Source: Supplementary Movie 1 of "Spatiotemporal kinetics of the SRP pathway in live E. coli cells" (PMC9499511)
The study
The authors label 4.5S RNA, the RNA part of the bacterial signal recognition particle (SRP), with one LD655 dye at its 3' end, electroporate it into living E. coli, and track single molecules to study how SRP works in the cell.

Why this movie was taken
It is an example of the raw tracking data. Cells grew into small colonies on an agarose pad at about 37 °C; the strain is probably unmodified DH5α, though the caption does not say. Single panel, widefield fluorescence: the greyscale signal is the LD655 dye, with 1.5 ms laser flashes and 20 ms per frame. Playback is 10 frames per second, 5 times slower than real time; the file repeats frames. Orange lines are cell outlines. The overlaid trajectory is coloured by the diffusion state assigned by a hidden Markov model: purple State 1, blue State 2 (State 1 has the lower diffusion coefficient). The model has three states; the legend lists two. Scale bar 0.5 µm.

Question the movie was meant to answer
How does a single labelled 4.5S RNA molecule move inside a living cell over time?

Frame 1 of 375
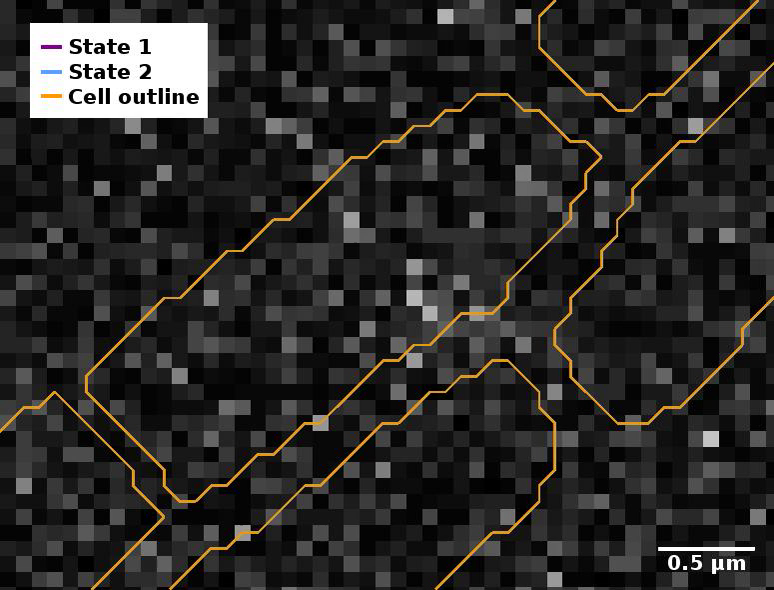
The cell in the middle is a rod-shaped *E. coli*, about 1 µm wide and nearly 3 µm long, packed among neighbours in a microcolony. Its signal recognition particle is 4.5S RNA bound to the protein Ffh. From earlier work, SRP samples translating ribosomes, holds on when a hydrophobic signal emerges from a nascent chain, and docks with its receptor FtsY at the inner membrane. The RNA helps the Ffh and FtsY GTPases assemble and fire, the ribosome passes to the SecYEG translocon, and SRP is released for another round.

The experiment follows one dye-labelled 4.5S RNA among the cell's many unlabelled native copies, and uses its mobility to infer its partners. A ribosome- or membrane-bound RNA should move slowly, probably State 1, while free RNA or SRP should cross the cell within a few 20 ms frames. Mobility alone cannot separate ribosome from membrane binding, or show that Ffh is attached.

At this moment no labelled RNA has been tracked. No trajectory is drawn, and the few brighter pixels beside the long wall near mid-cell barely exceed the noise. They could be a weakly detected molecule or chance, so the RNA's binding state is still unknown.

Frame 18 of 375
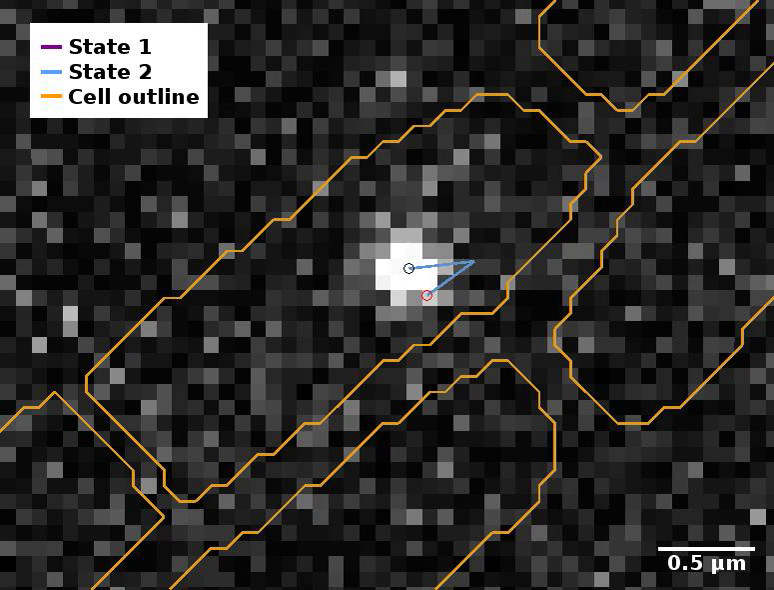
One labelled 4.5S RNA is now moving through the cytoplasm, and it is not held firmly by any partner. Its first two tracked steps, each about 0.3 µm in roughly 20 ms, take it poleward along the long wall, keeping about 0.2 µm inside it, and then back into the cell interior. The model assigns both to State 2. By a rough estimate the steps correspond to about 1.4 µm²/s, too fast for an RNA riding on a ribosome or a membrane protein. That is well below the 8 µm²/s reported for free tRNA (PMC5314786), but not far below the 1.7 to 2.1 µm²/s of large mobile proteins in *E. coli* (PMC7809386), so a free SRP would need little extra slowing. Brief sampling of ribosomes could add some, but two steps could also be short by chance, and motion along the depth axis is unseen. The reversal is ordinary Brownian motion and shows no targeting to the membrane.

The RNA was probably already present: a faint haze shifted around this same half of the cell before the bright spot appeared, as an out-of-focus molecule would. The brightening probably means it entered focus, though dye fluctuation is possible.

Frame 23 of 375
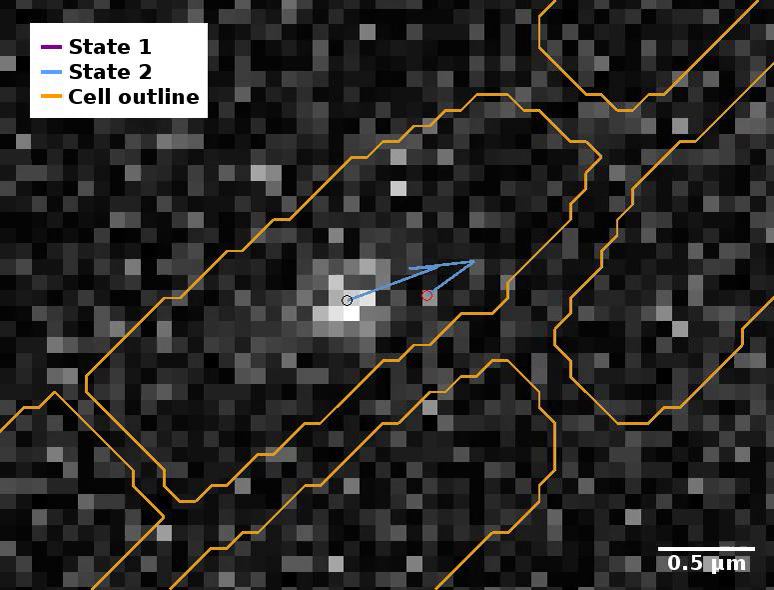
The 4.5S RNA is still moving freely through the cytoplasm, with no sign of lasting capture. Over about 40 ms it first moves only about 0.15 µm back toward the long wall, then jumps about 0.5 µm inward to near the middle of the cell. The model keeps both steps in State 2.

The short step need not be a pause on a ribosome: for random diffusion at this rate, roughly one step in six would be that small by chance. The long jump, however, is hard to explain if the RNA stayed on a ribosome or membrane protein. All four steps together give roughly 1.5 µm²/s, raising the earlier estimate slightly, though four steps remain a weak basis. Free SRP or RNA slowed by crowding and brief, unresolved ribosome contacts would fit, but Ffh is not visible.

The dye is dimmer than before, probably because the RNA moved in depth or the dye's emission fluctuated; dimming alone says nothing about binding.

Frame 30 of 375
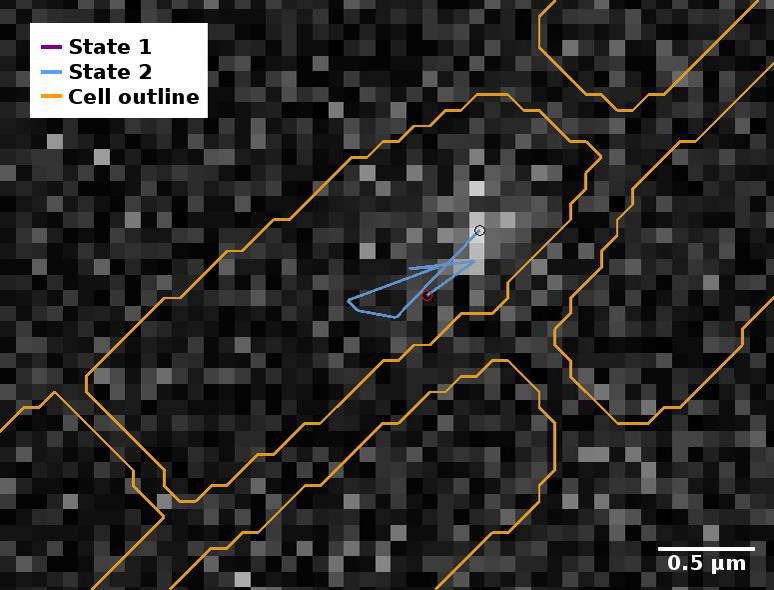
The 4.5S RNA keeps diffusing through the cytoplasm without being captured, and all three new steps over about 60 ms are assigned to State 2. It first shifts less than 0.1 µm, then about 0.2 µm, which brings it within roughly 0.2 µm of the long wall. It then leaps about 0.6 µm away toward the nearer pole, its longest step so far.

The small shift could reflect a brief ribosome contact, but at this mobility about one step in twenty would be that short by chance, so one among seven needs no binding. Any contact with the membrane or FtsY near the wall, if there was one, did not hold the RNA into the next frame. The leap also rules out stable anchoring over that 20 ms.

All seven steps give about 1.6 µm²/s, close to the earlier estimate, so free RNA or SRP slowed by crowding and fleeting contacts remains the likeliest reading. The dye's brightening near the wall and fading afterward probably reflect movement in depth or photon noise.

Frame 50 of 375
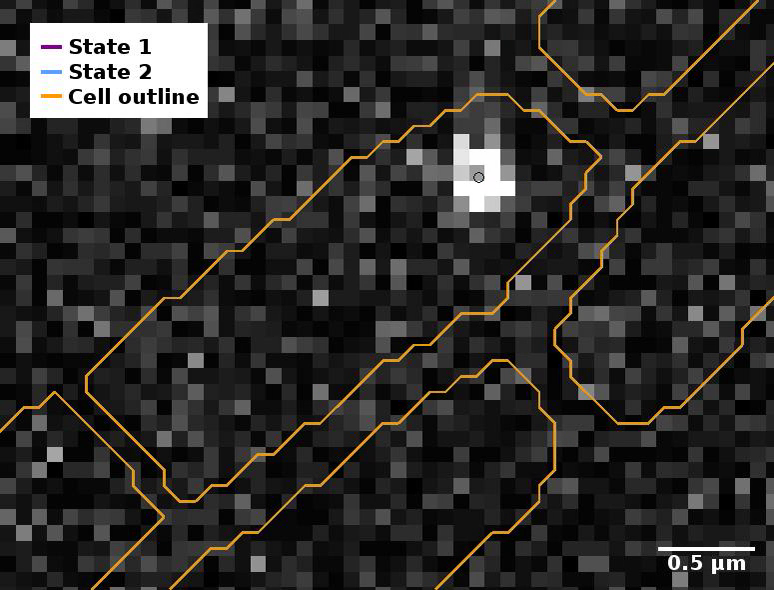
The 4.5S RNA shows no lasting capture in this half of the cell, and its first trajectory has ended. Its last two linked steps, both State 2, carry it about 0.4 µm across the cell toward the opposite long wall and then about 0.2 µm back. All nine steps give roughly 1.6 µm²/s, little changed.

The loss of the trajectory need not mean bleaching or departure. After about 40 ms a single unlinked spot is clear about 0.55 µm away toward mid-cell; it returns poleward, then shifts toward the other long wall before a new track begins nearer the pole. One spot at a time suggests the same RNA, though a second molecule is possible. If it is the same, those approximate unlinked steps imply about 2 µm²/s, close to the tracked rate, so it probably stayed in the same mobile form; a short spell in the model's unlisted third, faster state is possible but not needed.

The RNA is now bright and compact, probably because it is in focus. One position cannot show whether a ribosome or the membrane holds it, and no state is drawn yet.

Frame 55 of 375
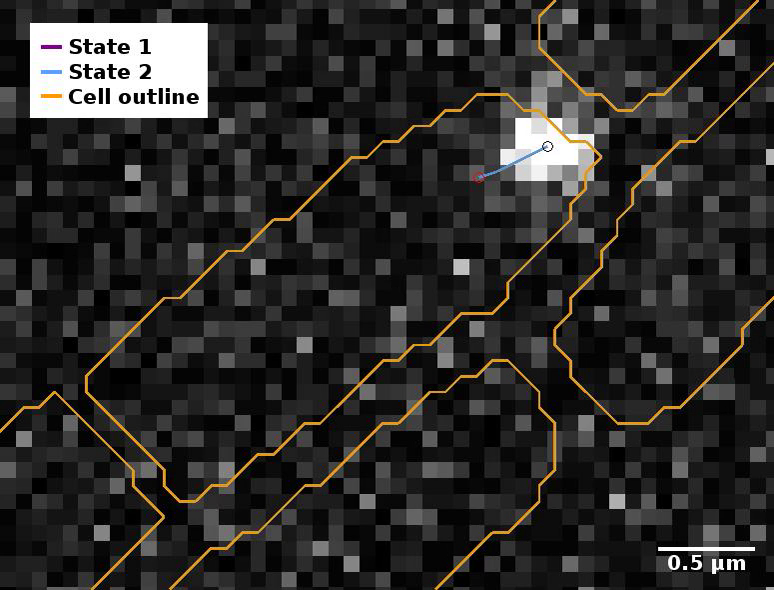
The 4.5S RNA is again diffusing through the cytoplasm rather than being held, and a second trajectory now takes it into the polar cap. Over about 40 ms it moves roughly 0.1 µm and then 0.3 µm in nearly the same direction, ending about 0.1 µm inside the cell outline. The model assigns both steps to State 2.

These steps give about 0.6 µm²/s, below the first trajectory's 1.5, but a pair this short would occur by chance about one time in five at that rate, so no change of partner is needed. Two steps in one direction are equally compatible with Brownian motion.

The RNA is now in a region that, in other *E. coli* studies, is rich in ribosomes and poor in DNA, and it is close to membrane where FtsY could be. Proximity is not docking; staying there over several frames would be better evidence. The glow beyond the outline is optical blur, not RNA leaving the cell.

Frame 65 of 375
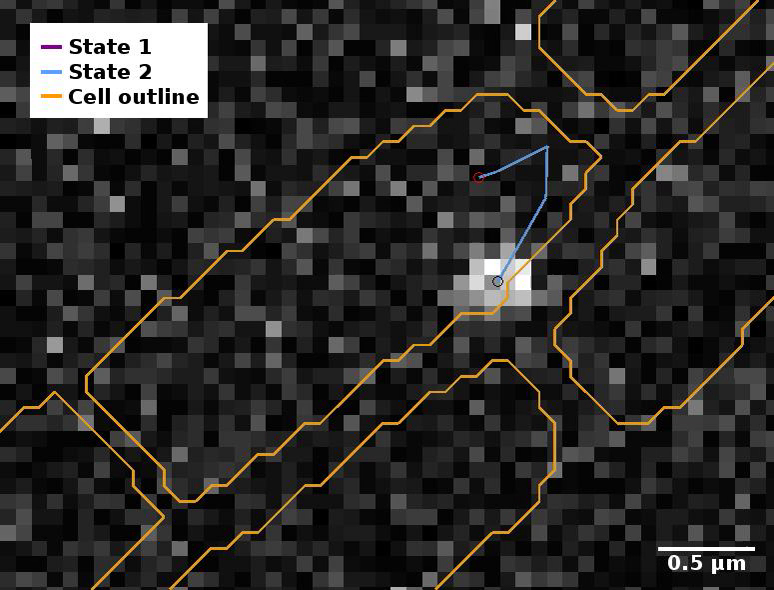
The polar cap did not keep the 4.5S RNA. It shifts only about 0.05 µm, then 0.2 µm, and reappears about 0.5 µm farther along the long wall, still in State 2. The smallest step could be a ribosome or membrane contact lasting roughly 20 ms, but at 1.5 µm²/s about one step in fifty would be that short by chance. The exit argues against docking that outlasts these few frames.

The RNA was not clearly detected during one 20 ms interval. Its drawn position then lies midway between its neighbours, so the tracker probably interpolated it, and the real path is unknown. The RNA may have gone out of focus, or the dye may have blinked.

Counting that gap as one 40 ms displacement, the second trajectory gives about 0.8 µm²/s, slower than the first. Chance, confinement by the cap or more frequent brief binding could each explain this. The RNA now lies within about 0.1 µm of the drawn outline, but closeness alone does not show FtsY binding.

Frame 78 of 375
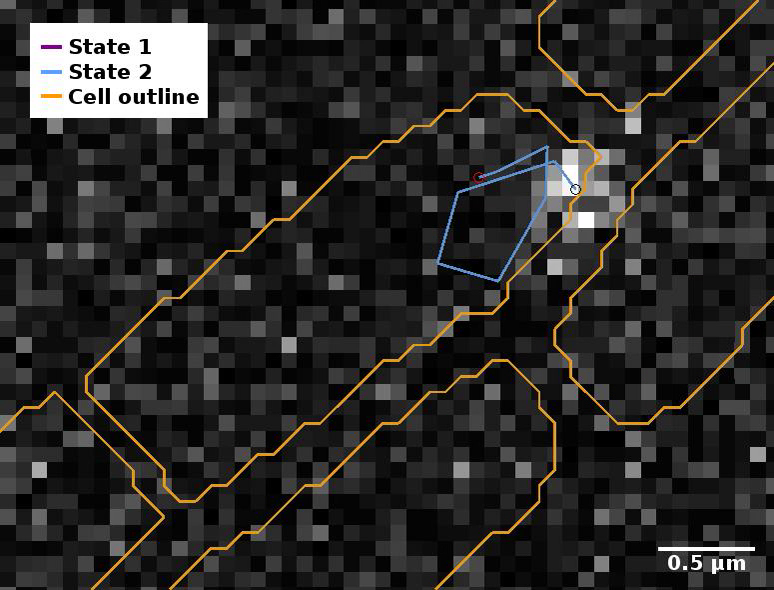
The 4.5S RNA leaves the long wall, crosses the cytoplasm and wanders back into the polar cap, so the membrane near its last position did not hold it even into the next 20 ms frame. It moves about 0.3 µm inward, then about 0.4 µm to within 0.15 µm of where this trajectory began. After one missed detection, drawn as an interpolated midpoint, it reappears in the cap about 0.5 µm away, then shifts 0.2 µm to the drawn outline, all in State 2.

The new displacements give about 1.4 µm²/s, close to the first trajectory's rate, and lift the second to about 1.1. That weakens the earlier suggestion of extra binding or cap confinement; chance now explains the slow start well enough. Free RNA or SRP with fleeting ribosome contacts still fits.

Returning to the cap does not show attraction, since diffusion over about 200 ms would often keep an RNA in this half. The spread-out spot is probably defocused, so its position at the outline cannot establish FtsY docking.

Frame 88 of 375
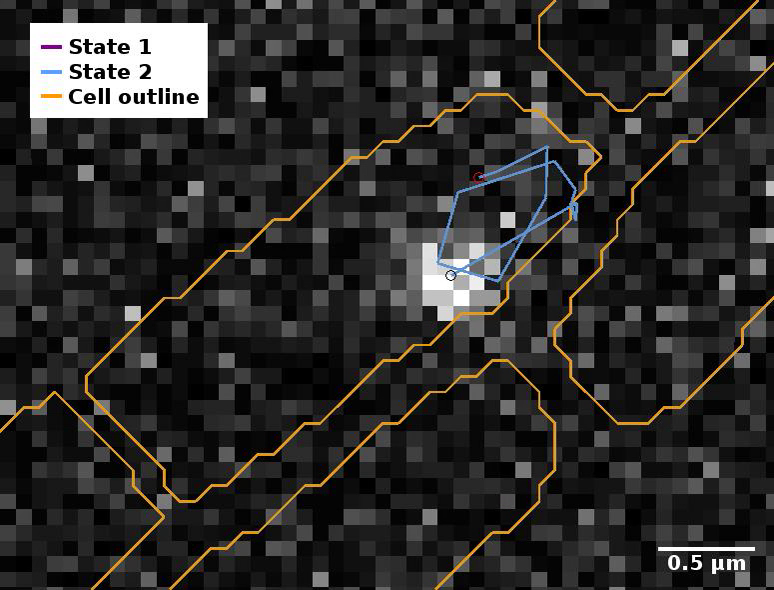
The 4.5S RNA lingers at the edge of the polar cap for about 60 ms, then escapes toward mid-cell. Three successive steps are only about 0.1 µm each, back and forth along the outline, equivalent to roughly 0.1 µm²/s. At its usual mobility, any given run of three this short would occur by chance only about once in 500 times. This makes it the best candidate yet for brief capture by a ribosome or the membrane, perhaps through FtsY. However, the dye is faint and spread out, so the positions are unreliable, and the model keeps State 2.

The RNA then appears bright and in focus about 0.75 µm away, its longest step yet, so any capture had ended. Diffusion at about 1.3 µm²/s, the new second-trajectory average, would rarely reach so far in 20 ms; a brief spell in the faster third state could. No spot remains in the cap, favouring one molecule, though linking to another is possible.

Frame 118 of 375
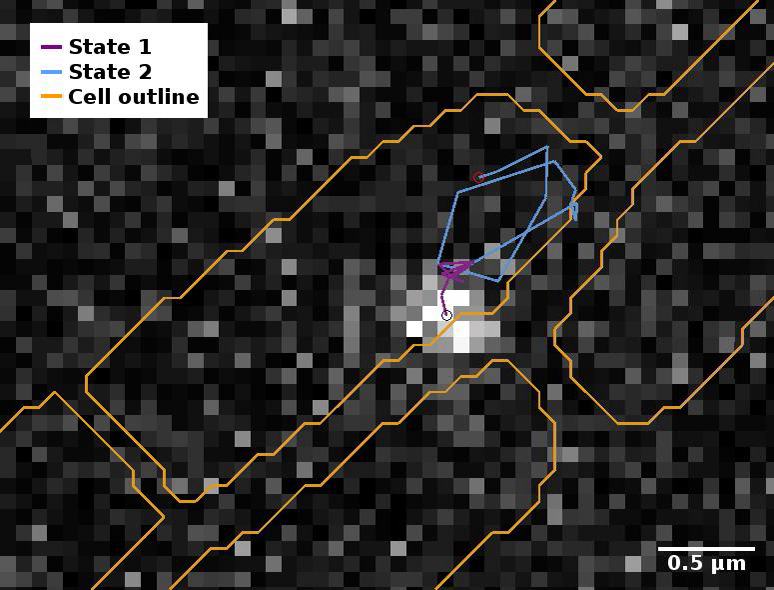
The 4.5S RNA has been captured: it enters State 1, the first slow episode drawn, and stays there for about 240 ms. For most of that time its positions scatter within about 0.2 µm, whereas free motion at its former 1.3 µm²/s would typically carry it about 1 µm, so chance is not a realistic explanation. The steps, none longer than 0.2 µm, give roughly 0.14 µm²/s; localization error makes this an upper estimate.

A translating ribosome is a likely partner, which at typical rates would add only about four amino acids in this time; binding at the membrane through FtsY is also possible. In the last 40 ms the RNA drifts about 0.2 µm to the long wall, still in State 1. An SRP-ribosome complex could reach the membrane this way, but docking is unproven. The slowdown starts right after the 0.75 µm jump, so this could still be another molecule, already bound but previously dark.

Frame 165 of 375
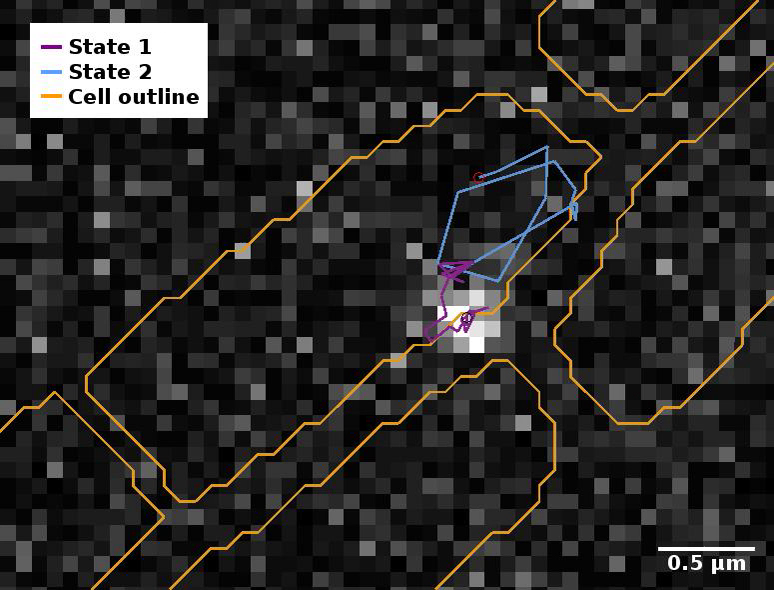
The 4.5S RNA stays captured, now beside the long wall. For about 380 ms more, all in State 1, it shuffles along roughly 0.3 µm of the outline, mostly in steps below 0.1 µm, and ends only about 0.1 µm from where it started. Free State 2 motion would have carried it back across the cytoplasm. These steps give at most about 0.1 µm²/s, and localization error, which also explains its crossing the drawn outline, contributes much of that.

The slow episode has now lasted about 620 ms, long for fleeting sampling of a ribosome without a signal. Prolonged residence at the wall strengthens the case for membrane association, probably an SRP-ribosome complex held by FtsY or at SecYEG. A ribosome lingering close to the membrane would look much the same, however.

The earlier interior phase may also have been on the membrane, because the upper or lower surface projects onto the cell's middle. Cytoplasmic capture followed by delivery is therefore plausible but not established.

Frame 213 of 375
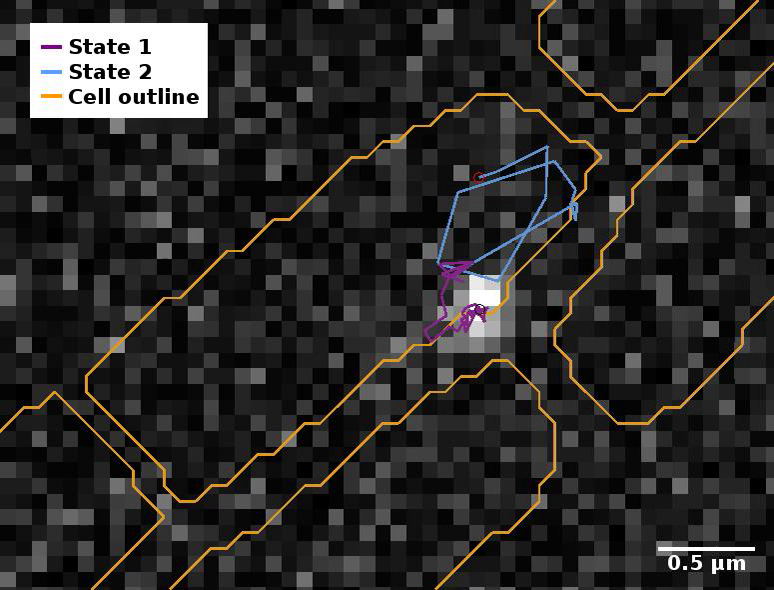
The 4.5S RNA is not released: it stays captured at the long wall for about 380 ms more, all in State 1, bringing this slow episode to about 1 s. It is also held more tightly than before, jittering within roughly 0.15 µm and ending less than 0.1 µm from where it was. Much of that jitter is probably localization error, so over the longer interval the apparent diffusion is only about 0.01 µm²/s or less, well below the earlier step-based limit.

In other *E. coli* studies, translating ribosomes average about 0.05 µm²/s, so an RNA on a freely roaming one would usually have wandered farther. That favours a membrane-anchored complex, perhaps SRP on a ribosome at FtsY or SecYEG. A ribosome confined in a polysome, nonspecific sticking and unseen motion in depth along the curved wall remain possible. At typical rates a ribosome would add some 15–20 amino acids in 1 s, but neither translation nor handover is visible.

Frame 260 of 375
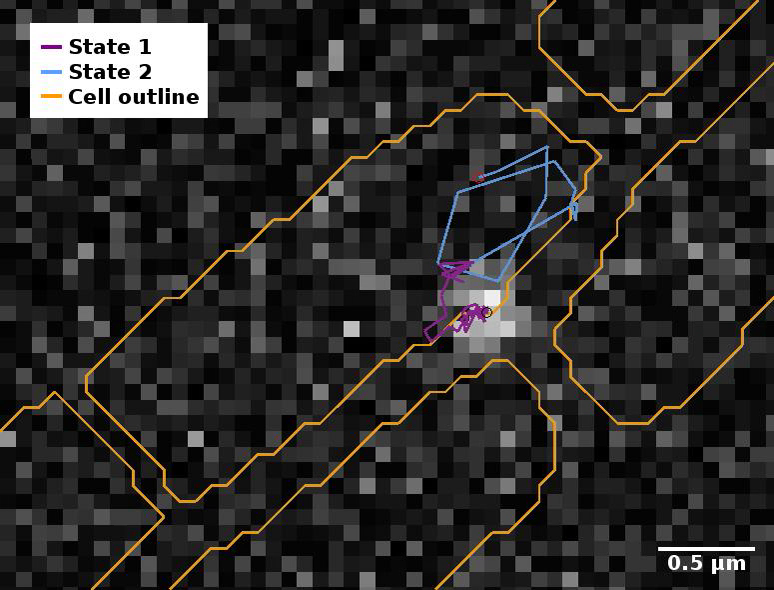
The 4.5S RNA is still captured and has become practically immobile at the long wall. For about 380 ms more, all in State 1, its positions stay within roughly 0.06 µm of their mean and end about 0.04 µm from the start. The scatter does not grow with time, so it is no more than localization error could produce. The slow episode now lasts about 1.4 s, with no release.

A ribosome roaming at 0.05 µm²/s would typically have moved about 0.3 µm, so a freely diffusing one is now very unlikely. The earlier preference for a membrane anchor needs tempering, however: many inner-membrane proteins in *E. coli* drift at about 0.2 µm²/s, and motion along the wall would be visible. About a quarter of SecA molecules are nevertheless immobile at the membrane, perhaps on active translocons with ribosomes (PMC7809386). An SRP–ribosome complex at FtsY or SecYEG could be restrained in the same way, or by a membrane-bound polysome. Nonspecific sticking fits too.

In vitro, SRP stays for tens of seconds on slowly translating ribosomes that expose a signal sequence (PMC4213662), so a dwell of this length needs nothing unusual. The spot's final dimming is not evidence of release, because its position holds.

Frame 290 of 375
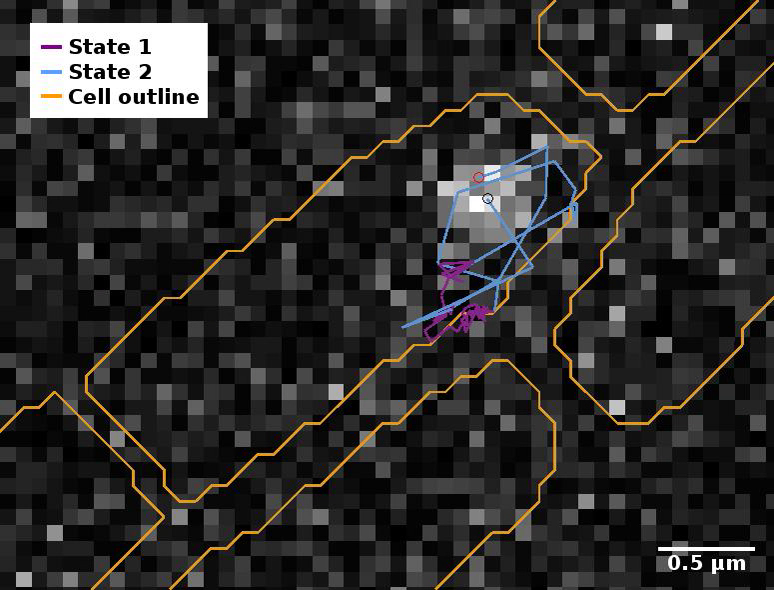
The 4.5S RNA lets go in two stages, with a brief recapture in between. The long slow episode ends after about 1.45 s, when two State 2 steps carry the RNA about 0.2 µm inward and then 0.3 µm back along the long wall. There the model returns it to State 1 for about 80 ms: its next four steps average about 0.1 µm, some 0.2 µm from the site where it had been held. At free mobility, four steps this short would be rare, so a real second contact at the wall is likely. Then it escapes in State 2, moving 0.3 µm along the wall, leaping about 0.75 µm back toward the pole and crossing 0.4 µm of the cell, to within roughly 0.15 µm of where this trajectory began.

No spot remains at the wall. Together these favour one RNA that bound, slipped, rebound and let go, and rule out permanent sticking, though linking to a second molecule or transient sticking remains possible. The five State 2 steps are as fast as before capture or somewhat faster, but too few to show a different form.

The sequence fits SRP handing over its ribosome, with Ffh and FtsY hydrolysing GTP and separating, but neither event is visible. The short recapture could be a second ribosome, FtsY or translocon met while still beside the membrane, or an incomplete release. An aborted targeting attempt would look the same.

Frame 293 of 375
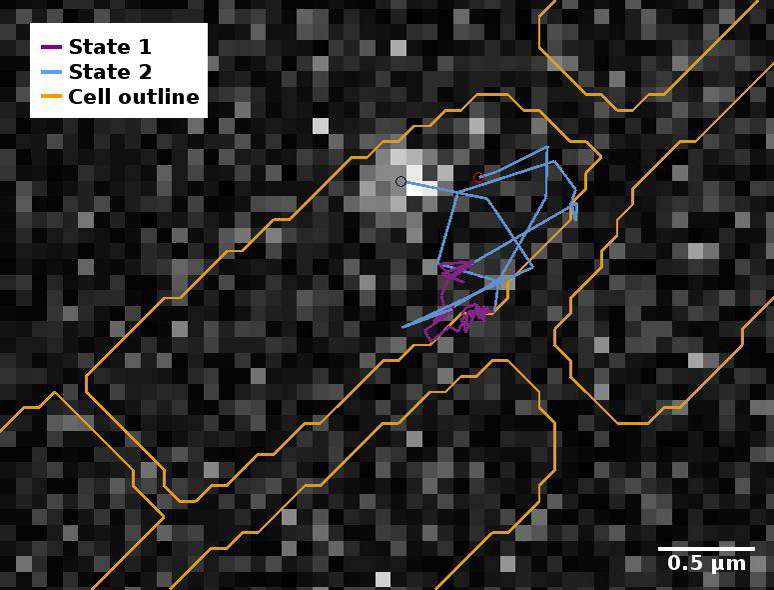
The released 4.5S RNA keeps diffusing freely, and the brief recapture at the wall is not repeated. In a single step of about 20 ms, assigned to State 2, it moves roughly 0.45 µm toward mid-cell. It ends about 0.2 µm inside the long wall opposite its former holding site and some 0.8 µm from that site.

At the pre-capture rate of about 1.3 µm²/s, roughly one step in eight would be this long by chance, so the faster third state is not needed for this step. The six State 2 steps since the long hold ended average about 2.4 µm²/s. That exceeds the rate before capture, but so few steps would differ this much by chance about once in twenty times. The same mobile form, probably free RNA or SRP sampling ribosomes again, therefore remains plausible; a lighter form or a third-state step is possible.

Neither closeness to this wall nor one step toward it shows a new targeting attempt. The spot is broad, probably from defocus, so its exact position is uncertain.

